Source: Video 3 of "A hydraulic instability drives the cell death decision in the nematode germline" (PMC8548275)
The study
The authors image germlines of living, paralysed young adult hermaphrodites, measuring germ cell volumes and cytoplasmic flows, and ask how some germ cells come to grow and others to die.

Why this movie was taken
It belongs to the measurement of how often germ cells divide or die along the gonad. The file's content is uncertain. Its caption gives the distal region of strain SWG59, with a GFP fusion (pie-1p/GFP::C36E8.5) used to count metaphase spindles, plus LifeAct::mKate. But the paper cites Video 3 for cell death events, which were counted in SWG016 (YFP::actin in the surrounding sheath cells, plus LifeAct::mKate for germ cell actin). One grey channel is shown, unlabelled, so the marker and gonad region should not be assumed. Maximum intensity projection per the caption; the methods give 41 planes 1 µm apart, every 30 s, but the printed clock runs 0 to 44 min over 45 frames, about 1 min per frame. Scale bar 10 µm.

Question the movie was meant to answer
What events happen to individual cells in this part of the germline, where and when?

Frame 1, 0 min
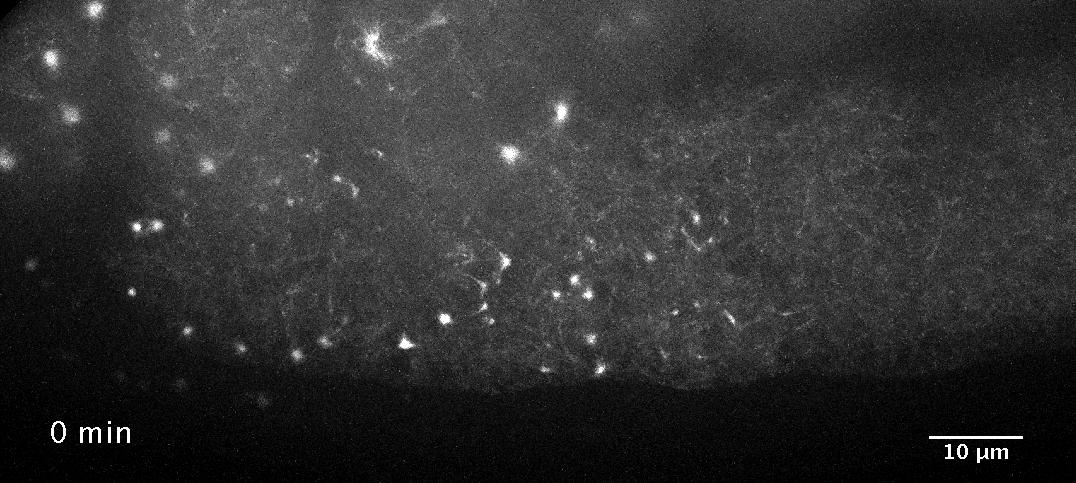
The C. elegans gonad arm is a tube of germ cells arranged around a shared cytoplasmic core, the rachis, into which each cell opens through an actin-lined bridge. Somatic sheath cells wrap much of the tube. In other work, germ cells divide by mitosis near the distal tip, then enter meiosis; near the bend, many die by apoptosis and are engulfed by the sheath, while survivors grow into oocytes using cytoplasm delivered through the rachis. The movie should show which of these fates individual cells meet, where and when: a division would appear as a compact spindle that elongates and separates, a death as a cell that shrinks, often inside a sheath actin shell.

At the start, the tissue ends bluntly on one side and carries a fine thread-like mesh. About twenty compact foci, roughly 1 µm across, lie in it, some trailing short filaments, and they cluster toward the rounded end. Foci with radiating threads suit centrosomes and microtubules, as expected for the caption's strain; the germ cells' honeycomb of cortical actin is not evident, although sheath actin cannot yet be excluded. One pair about 2 µm apart at the rounded end could be a small mitotic spindle. Larger, blurrier foci lie in and around faint round outlines along the opposite margin, which may be cells of another tissue, perhaps embryos in the uterus. One frame cannot establish division or death.

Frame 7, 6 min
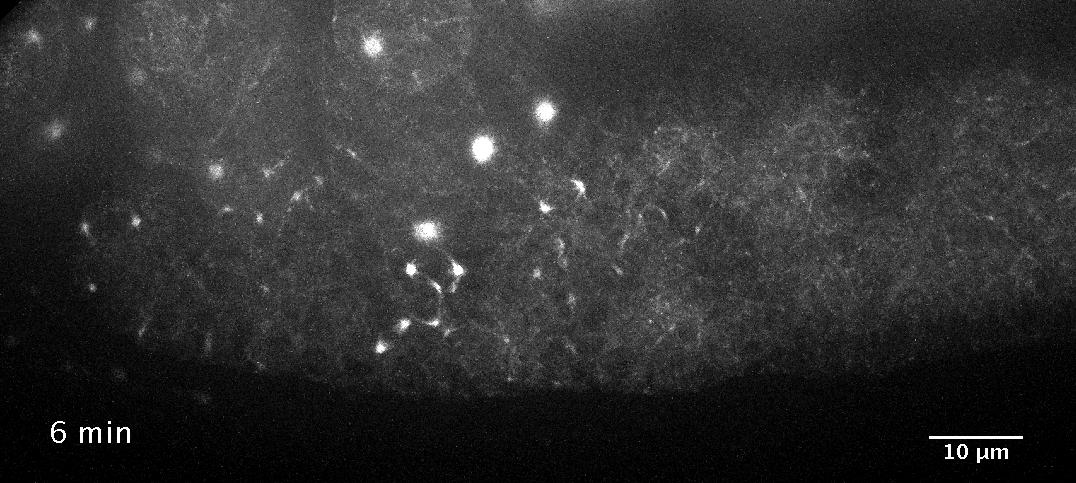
Several cells are in mitosis, and their paired foci behave as spindle poles, so the label is probably tubulin. In the germ cell at the rounded end, the poles stay about 2–2.7 µm apart until 2 min, reach 4 µm by 3 min, then ease to about 5.5 µm. A pair in the lower middle separates from 2 to about 4.5 µm on the same schedule while fading. A short hold, quick elongation and dimming suit anaphase followed by loss of microtubules; chromosomes and cleavage are not seen.

A third germ cell, in the lower tissue, is a step behind. Its centrosomes draw in steadily from 5 to about 3–3.5 µm by 4–6 min, as expected when the nuclear envelope breaks down and a spindle forms. Two more centrosome pairs gather tubulin and brighten while staying about 4–5 µm apart, probably still in prophase.

Just beyond the rounded end, two larger poles jump from about 5 to 9 µm apart between 1 and 3 min, reach 10.5 µm and dim. That span is too wide for these small germ cells, so this is probably anaphase in an overlying embryo. Another large pair, next to the round bodies, brightens about 8 µm apart, arguing against general bleaching. No cell visibly shrinks or dies.

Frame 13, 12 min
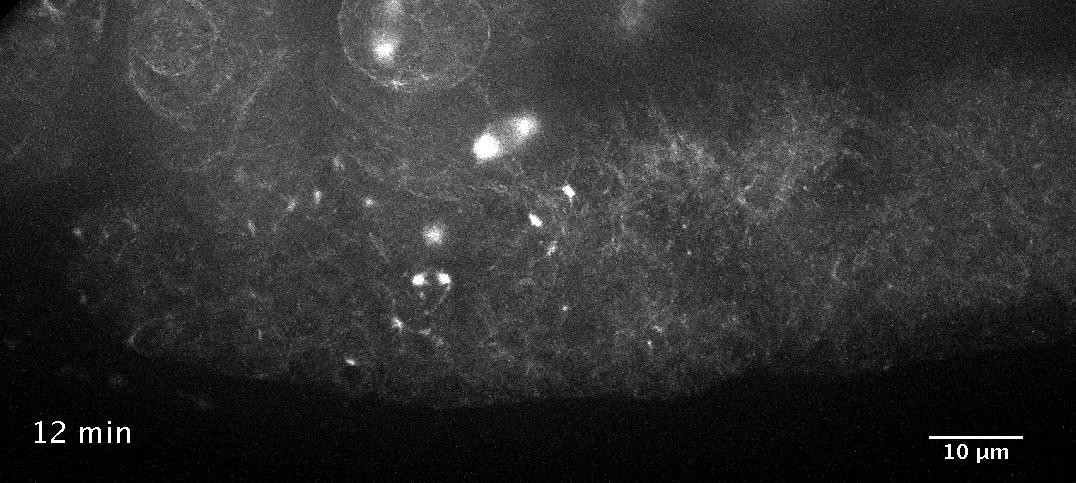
A germ cell in the middle of the tissue probably goes through nuclear envelope breakdown and builds a spindle. Its two bright centrosomes stay about 5 µm apart, with microtubule strands curving between them, until 10 min. By 11 min they draw in to about 2.7 µm and stay close. In other work on worm germ cells labelled with GFP-tubulin, pole spacing shrinks until envelope breakdown ends, settles at a stable minimum, then rises fast at anaphase (PMC11706408). C36E8.5 encodes β-tubulin, so this behaviour fits the caption's strain.

A larger cell, probably embryonic, does this more gradually: its poles approach from about 8 to 5.5 µm while a microtubule haze fills the gap from 7 min, suggesting spindle assembly. The lower-tissue germ cell that drew its poles together a few minutes ago now enters anaphase: they go from 3.6 µm at 7 min to 5.2 µm at 8 min and 6.4 µm by 12 min, dimming as they part. Its spindle held for only about 3–4 min. The earlier anaphase pair at the rounded end fades, consistent with mitotic exit. No death is visible.

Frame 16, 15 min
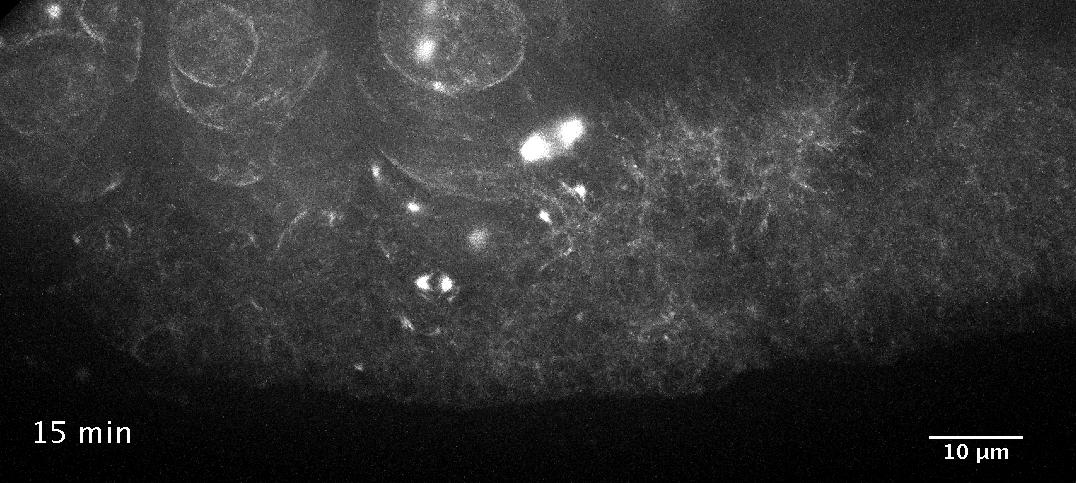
The two spindles formed earlier now hold their length, as cells do while chromosomes attach and align and the spindle checkpoint delays anaphase. In the mid-tissue germ cell the poles stay about 2.6–2.8 µm apart from 12 to 15 min, with inward-tapering signal that suits half-spindles. The larger cell's poles also settle, near 4.5 µm, with microtubules filling the gap. Both are probably in prometaphase or metaphase, though the chromosomes are unlabelled.

The larger spindle slides about 5 µm, almost in step with the big round bodies and a blurred focus between them, while the germ cell spindle barely shifts. This supports embryonic cells lying over the gonad, so their divisions should not be counted as germ cell events. Two further foci, roughly 5.5 µm apart, travel with that layer and brighten by 15 min, possibly a centrosome pair gathering tubulin.

In a neighbouring germ cell, centrosomes remain about 4.5 µm apart with curved microtubules nearby, consistent with an intact nucleus between them. No anaphase or death is evident.

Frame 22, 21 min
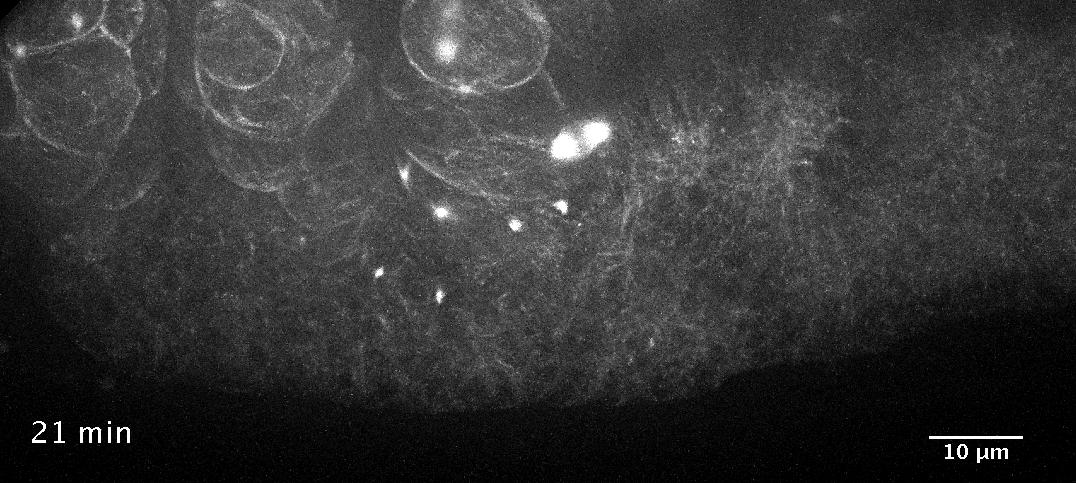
The mid-tissue germ cell enters anaphase, about 6 min after its spindle formed, close to the usual wait: worm germline progenitors, studied mostly in larvae, average just under 6 min (PMC11706408). Its poles stay about 2.6 µm apart through 16 min, jump to about 4 µm by 17 min and 5.3 µm by 18 min, then slow to about 7 µm by 21 min. The fast start suits loss of sister cohesion, with cortical pulling or sliding midzone microtubules driving the poles apart. The poles also shrink, suggesting mitotic exit; cleavage is not visible.

The neighbouring germ cell's centrosomes remain about 5–5.5 µm apart and become more compact, probably still awaiting nuclear envelope breakdown. The larger, probably embryonic, spindle stays together; a dim gap across its middle could be aligned chromosomes excluding tubulin. That hold is long for an early embryonic mitosis, so checkpoint delay or imaging stress is possible. Its layer drifts nearly 3 µm while the germ cells, including the waiting neighbour, slide more than 1 µm the opposite way, which separates embryo from gonad clearly. The centrosome pair in the embryonic layer keeps its 5.5 µm spacing. No death is visible.

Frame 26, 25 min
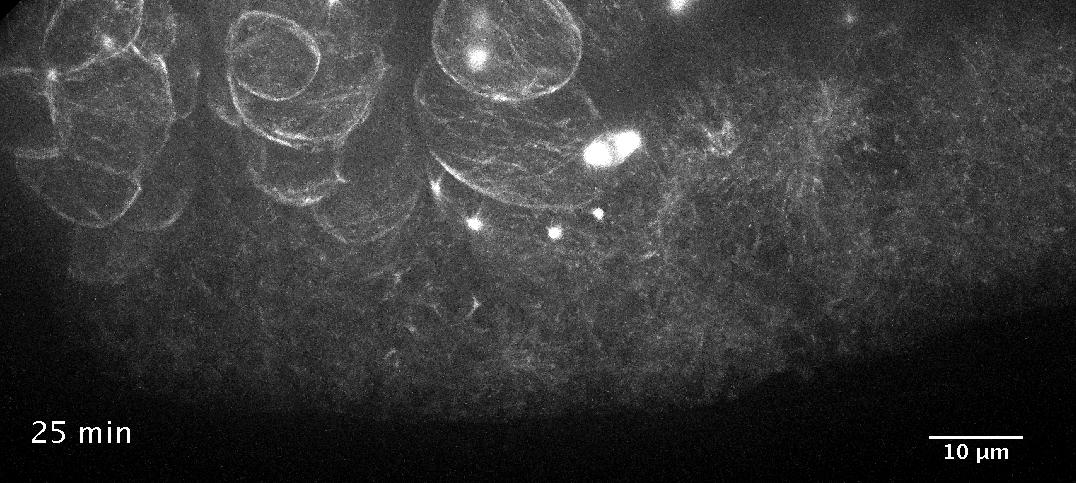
The mid-tissue germ cell is leaving mitosis and dismantling its spindle poles. The poles creep from about 7 to almost 9 µm apart, much slower than the initial anaphase jump, while their compact tubulin signal becomes ragged and nearly disappears by 25 min. In worm embryos, pericentriolar material disassembles at mitotic exit as the phosphatase PP2A acts on it and cortically directed microtubule pulling tears it apart (PMC5829501), which could explain the tufted remnants. Cleavage remains unseen, so two daughters are inferred.

The neighbouring germ cell's centrosomes stay a little over 5 µm apart, as expected if its nuclear envelope is still intact. The larger spindle still has not entered anaphase about 14 min after assembly; its length is nearly unchanged, strengthening the case for delay or arrest.

Microtubules along the big round cells become clearer while the germline mesh stays equally sharp, probably as the embryos move into the imaged depth. Embryos and germ cells now drift the same way by about 3.5 µm, probably because the whole animal shifts; this does not undo their earlier movement in opposite directions. No death is visible.

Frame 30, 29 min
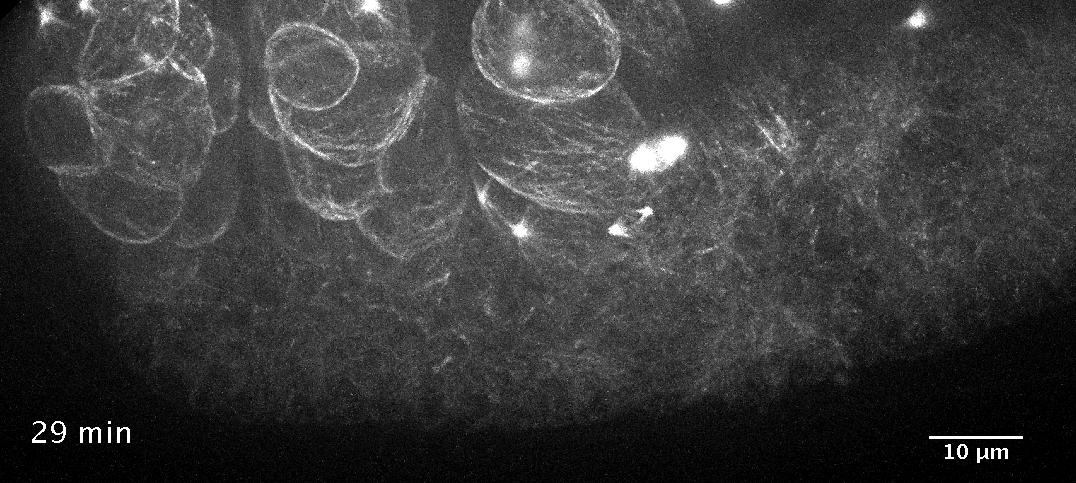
The neighbouring germ cell probably breaks down its nuclear envelope and begins assembling a spindle, ending its long prophase wait. Its centrosomes are compact and about 5 µm apart at 25 min, turn wedge-shaped with short microtubule tails by 26–27 min, then draw in to about 4 µm by 28 min and hold there. Tails pointing into the space between them suggest microtubules entering the former nuclear region to capture chromosomes. The poles remain well short of the 2.6 µm spindle of the germ cell that divided earlier, so this is likely early prometaphase.

This cell travels about 6 µm with the germline, while the embryonic layer moves about 4 µm. The second centrosome pair lags with the embryos; it stays about 5.4 µm apart with astral microtubules, consistent with an intact nucleus between the centrosomes of an embryonic cell. The larger spindle still shows no anaphase about 18 min after assembly; the dim band midway between its poles persists, as aligned chromosomes excluding tubulin would produce, which would place any arrest at metaphase. Beyond it, a lone focus brightens, through centrosome maturation or drift into the imaged depth. No death is visible.

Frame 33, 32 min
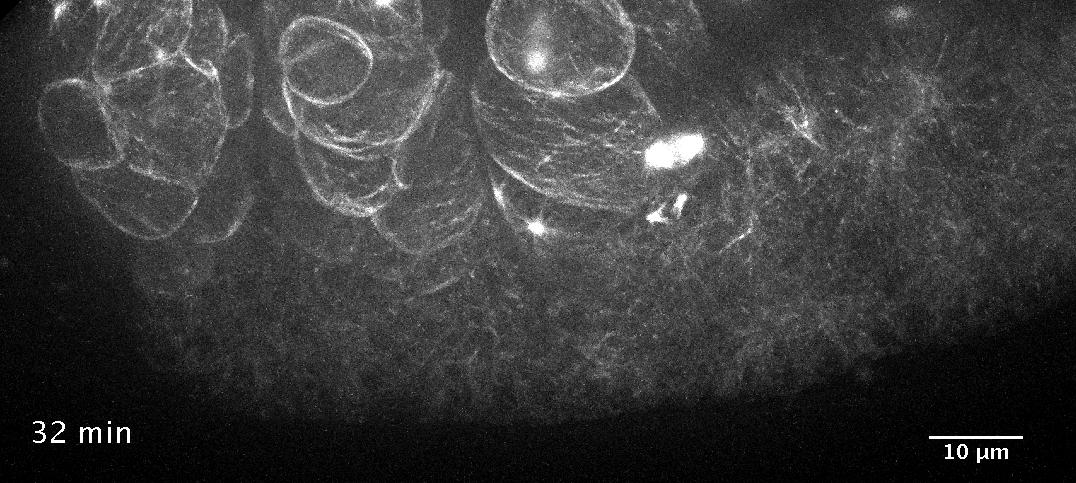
The dividing germ cell is organizing its spindle, probably progressing through prometaphase. Its poles stay about 4 µm apart, with no clear shortening, while the wedges at each pole become thicker microtubule bundles. One pole opens into a clear V by 30 min, its arms reaching toward the partner around a dim space that could hold the unlabelled chromosomes. The poles remain much farther apart than the earlier germ cell's 2.6 µm, so alignment is probably incomplete; anaphase is not seen.

The second centrosome pair, in the embryonic layer, stays about 5.4 µm apart with astral microtubules, still as expected around an intact nucleus. The larger spindle keeps its length about 21 min after assembly, further supporting arrest or severe delay.

The lone focus dims and blurs by 31–32 min; leaving the imaged depth is likelier than disassembly, so its brightening is weak evidence for maturation. Near the germ cell spindle, curved microtubule bundles become clearer in the mesh, through bundling or a depth shift. No death is visible.

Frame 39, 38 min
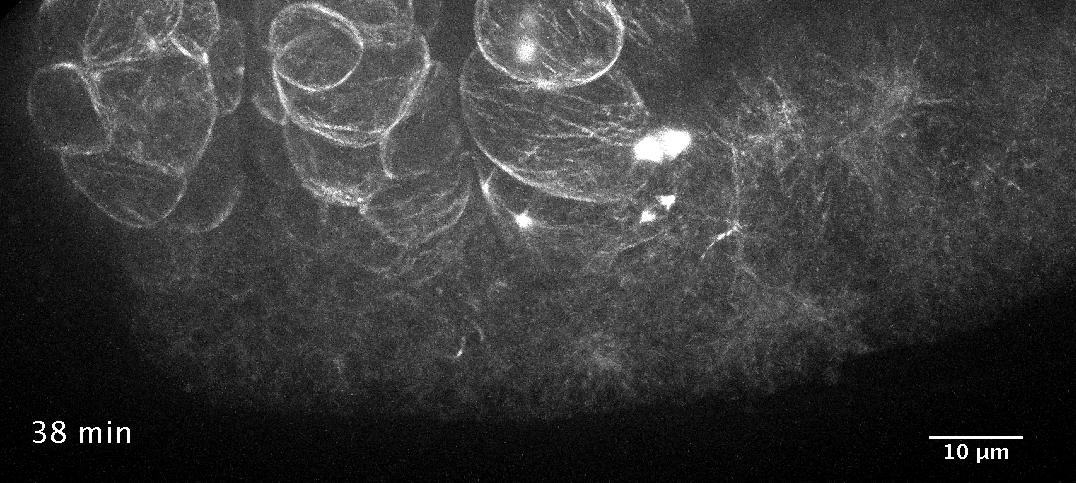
The germ cell tightens its spindle a little but has not entered anaphase, so it is probably in prometaphase or metaphase, held until its chromosomes attach and align. Its poles ease from about 4 to 3.4 µm apart while the open V closes into a short cone with its partner facing it. They never come as close as the earlier germ cell's 2.6 µm, so this spindle may be tilted less, built longer, or not yet balanced. It is now about 10 min past probable envelope breakdown, against roughly 6 min from spindle assembly to anaphase in that earlier cell. That suggests a longer checkpoint delay, though cell-to-cell variation or imaging stress could also explain it.

The larger spindle is still unseparated about 27 min after assembly, making arrest likelier. The second, embryonic centrosome pair keeps its roughly 5 µm spacing.

Farther along the tissue, one dense microtubule tuft loosens while long fibres persist or sharpen, probably through rearrangement of interphase microtubules or a depth shift. In the lower tissue, a faint fleck visible from 33 min brightens into a short filament by 36 min; without a partner, it is not evidence of division. No death is visible.

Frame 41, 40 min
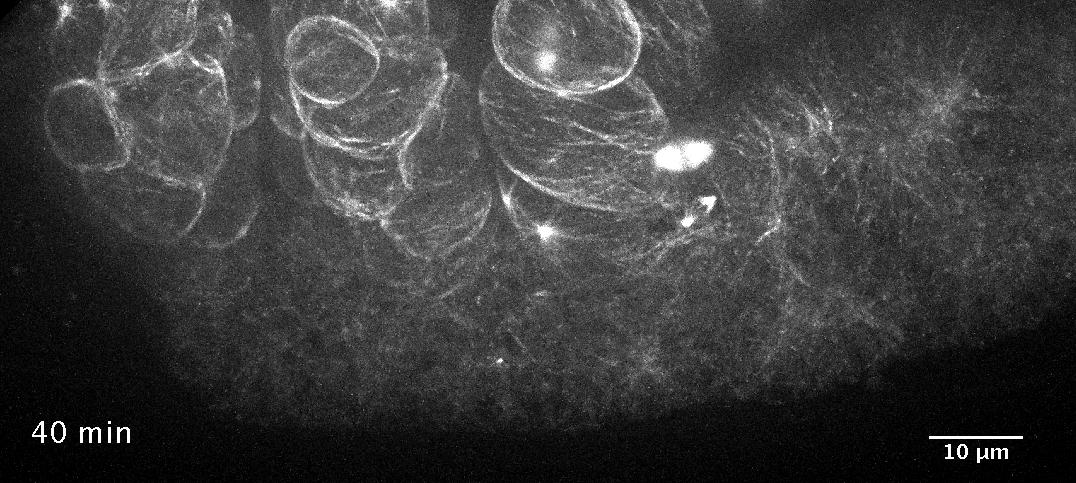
The germ cell still holds its spindle without committing to anaphase, about 12 min after probable envelope breakdown. Its poles remain about 3.4 µm apart, with nothing like the jump of more than 1 µm within a minute seen in the earlier germ cell. One pole spreads into a V again; chromosome attachment may still be unfinished, keeping the checkpoint active.

The larger spindle is also unchanged: its length holds, and only a thin dim line still divides its two bright halves. Half-spindles meeting across aligned chromosomes would look like this, favouring metaphase arrest over a spindle that never organized.

The germ cell spindle and lower tissue shift about 4 µm, whereas the larger spindle, the second centrosome pair and the round cells shift only about 2–2.5 µm. The two layers are sliding past each other again, which keeps the waiting centrosome pair, still about 5 µm apart, with the embryos rather than the germline. The short filament in the lower tissue shrinks to a dot, through shortening or tilting. No death is visible.

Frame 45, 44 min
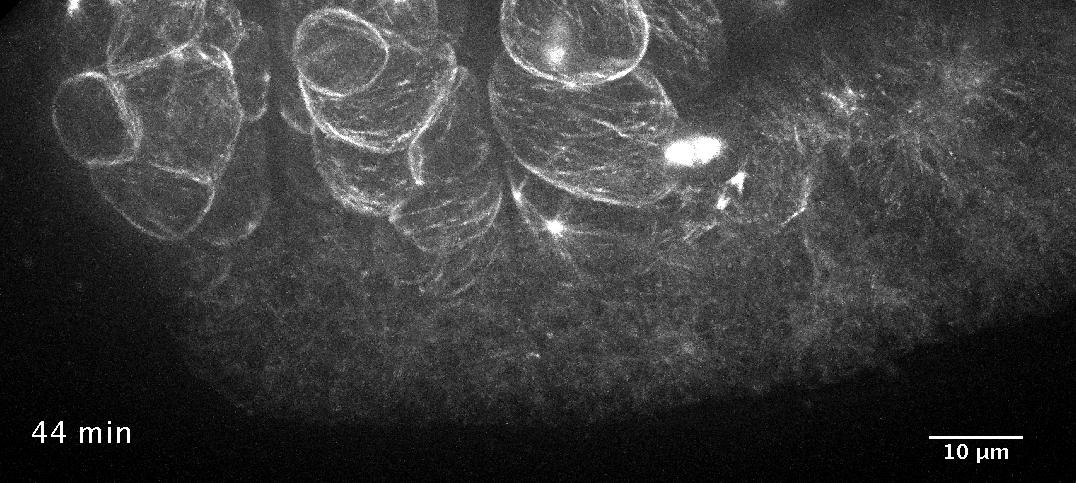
The germ cell is still holding its spindle, probably in prometaphase or metaphase, about 16 min after presumed envelope breakdown. Its poles stay near 3.5 µm apart, with no anaphase jump, and microtubule arms remain splayed at both poles, reaching toward each other around a dim middle. Chromosome attachment may still be unfinished, keeping the checkpoint active. The axis turns by roughly 10–15°, through astral pulling or movement of the whole tissue.

This spindle and the lower tissue move together by 3–4 µm; the larger spindle, second centrosome pair and round cells move only about 1 µm. That again separates germline from embryos. The larger spindle remains unseparated about 33 min after assembly, so arrest is likely. The bright dot in the lower tissue stretches into a filament again by 42 min and is still there at the end, favouring tilting over disassembly.

The movie ends with two germ cells followed from spindle assembly through anaphase, another still held, and no visible death, matching the division-counting caption.

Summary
The C. elegans germline renews itself by mitosis: a cell's two centrosomes gather tubulin, the nuclear envelope breaks down, microtubules capture chromosomes, and a checkpoint holds anaphase until all are attached. The label behaves like GFP-tubulin, although the file does not state it. Two germ cells separated their poles at about 3 min. A third drew its centrosomes from 5 to about 3–3.5 µm by 4–6 min and entered anaphase at 7–8 min. The best-followed germ cell drew its centrosomes together at 10–11 min, held a 2.6 µm spindle until 16 min, elongated it from 17 min, and lost its poles by 25 min. A neighbour kept its centrosomes about 5 µm apart until 26–27 min, began a spindle by 28 min, and still held it near 3.5 µm at 44 min. A second layer of large round cells, probably embryos in the uterus, slides independently of the germline from about 13 min. One pair of large poles beyond the rounded end separated at 2–4 min, probably an embryonic anaphase; another large spindle, assembled around 11 min, never separated. Chromosomes, nuclear envelopes and cleavage were inferred, not seen.

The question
The movie answers partly. The germ cell events it shows are mitotic: four probable anaphases, two at about 3 min, one at 7–8 min and one at 17 min, plus one spindle still held from 28 to 44 min. All five cells lie within about 55 µm of the tissue's rounded end, and no comparable pole pairs are resolved farther along it. The 6, 12, 21 and 44 min frames show these stages. No death is visible, but a tubulin label would reveal shrinkage or sheath engulfment poorly, so deaths are not excluded. The content suits the division-counting caption better than the cell-death citation. Mitoses grouped near a blunt end suggest the distal germline, but the distal tip cell and bend are not identified, and embryonic poles would inflate an automatic count, so a division rate cannot be derived safely.

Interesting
First, germ cells differ in how long they hold a spindle: about 3–4 min, 6 min, and at least 16 min. Germline progenitors in other work average just under 6 min, and reduced insulin signalling can stretch this to about 25 min (PMC11706408). The long-held cell also never shortened its spindle to the earlier cell's 2.6 µm. Attachment errors, light damage or loss of feeding under paralysis could prolong the checkpoint. I am fairly sure of the difference, unsure of the cause. Test with a histone marker, lower light doses, and checkpoint mutants such as mdf-2.

Second, embryonic cells near the gonad seem to stall. One pair of poles separates normally at the start, yet the later spindle stays together for about 33 min with a dim midline, and another centrosome pair keeps its roughly 5–5.5 µm spacing from 15 min onward. Low oxygen is one guess: embryos given 30 min of anoxia hold cells in prophase and metaphase (PMC1343549), although there astral microtubules thin, and here they persist. The hold is clear; arrest is likely. Histone marking and controlled oxygen would test it.

Third, about twenty compact foci in the lower tissue fall to about six by 12 min, while its mesh keeps nearly the same sharpness and brightness; no anaphase occurs in either layer after 17 min. Cells finishing mitosis without replacements would explain this better than bleaching or a large depth shift, though a small one remains possible; my confidence is moderate. Test by tracking a centrosome marker through the whole gonad, comparing continuous with sparse imaging.

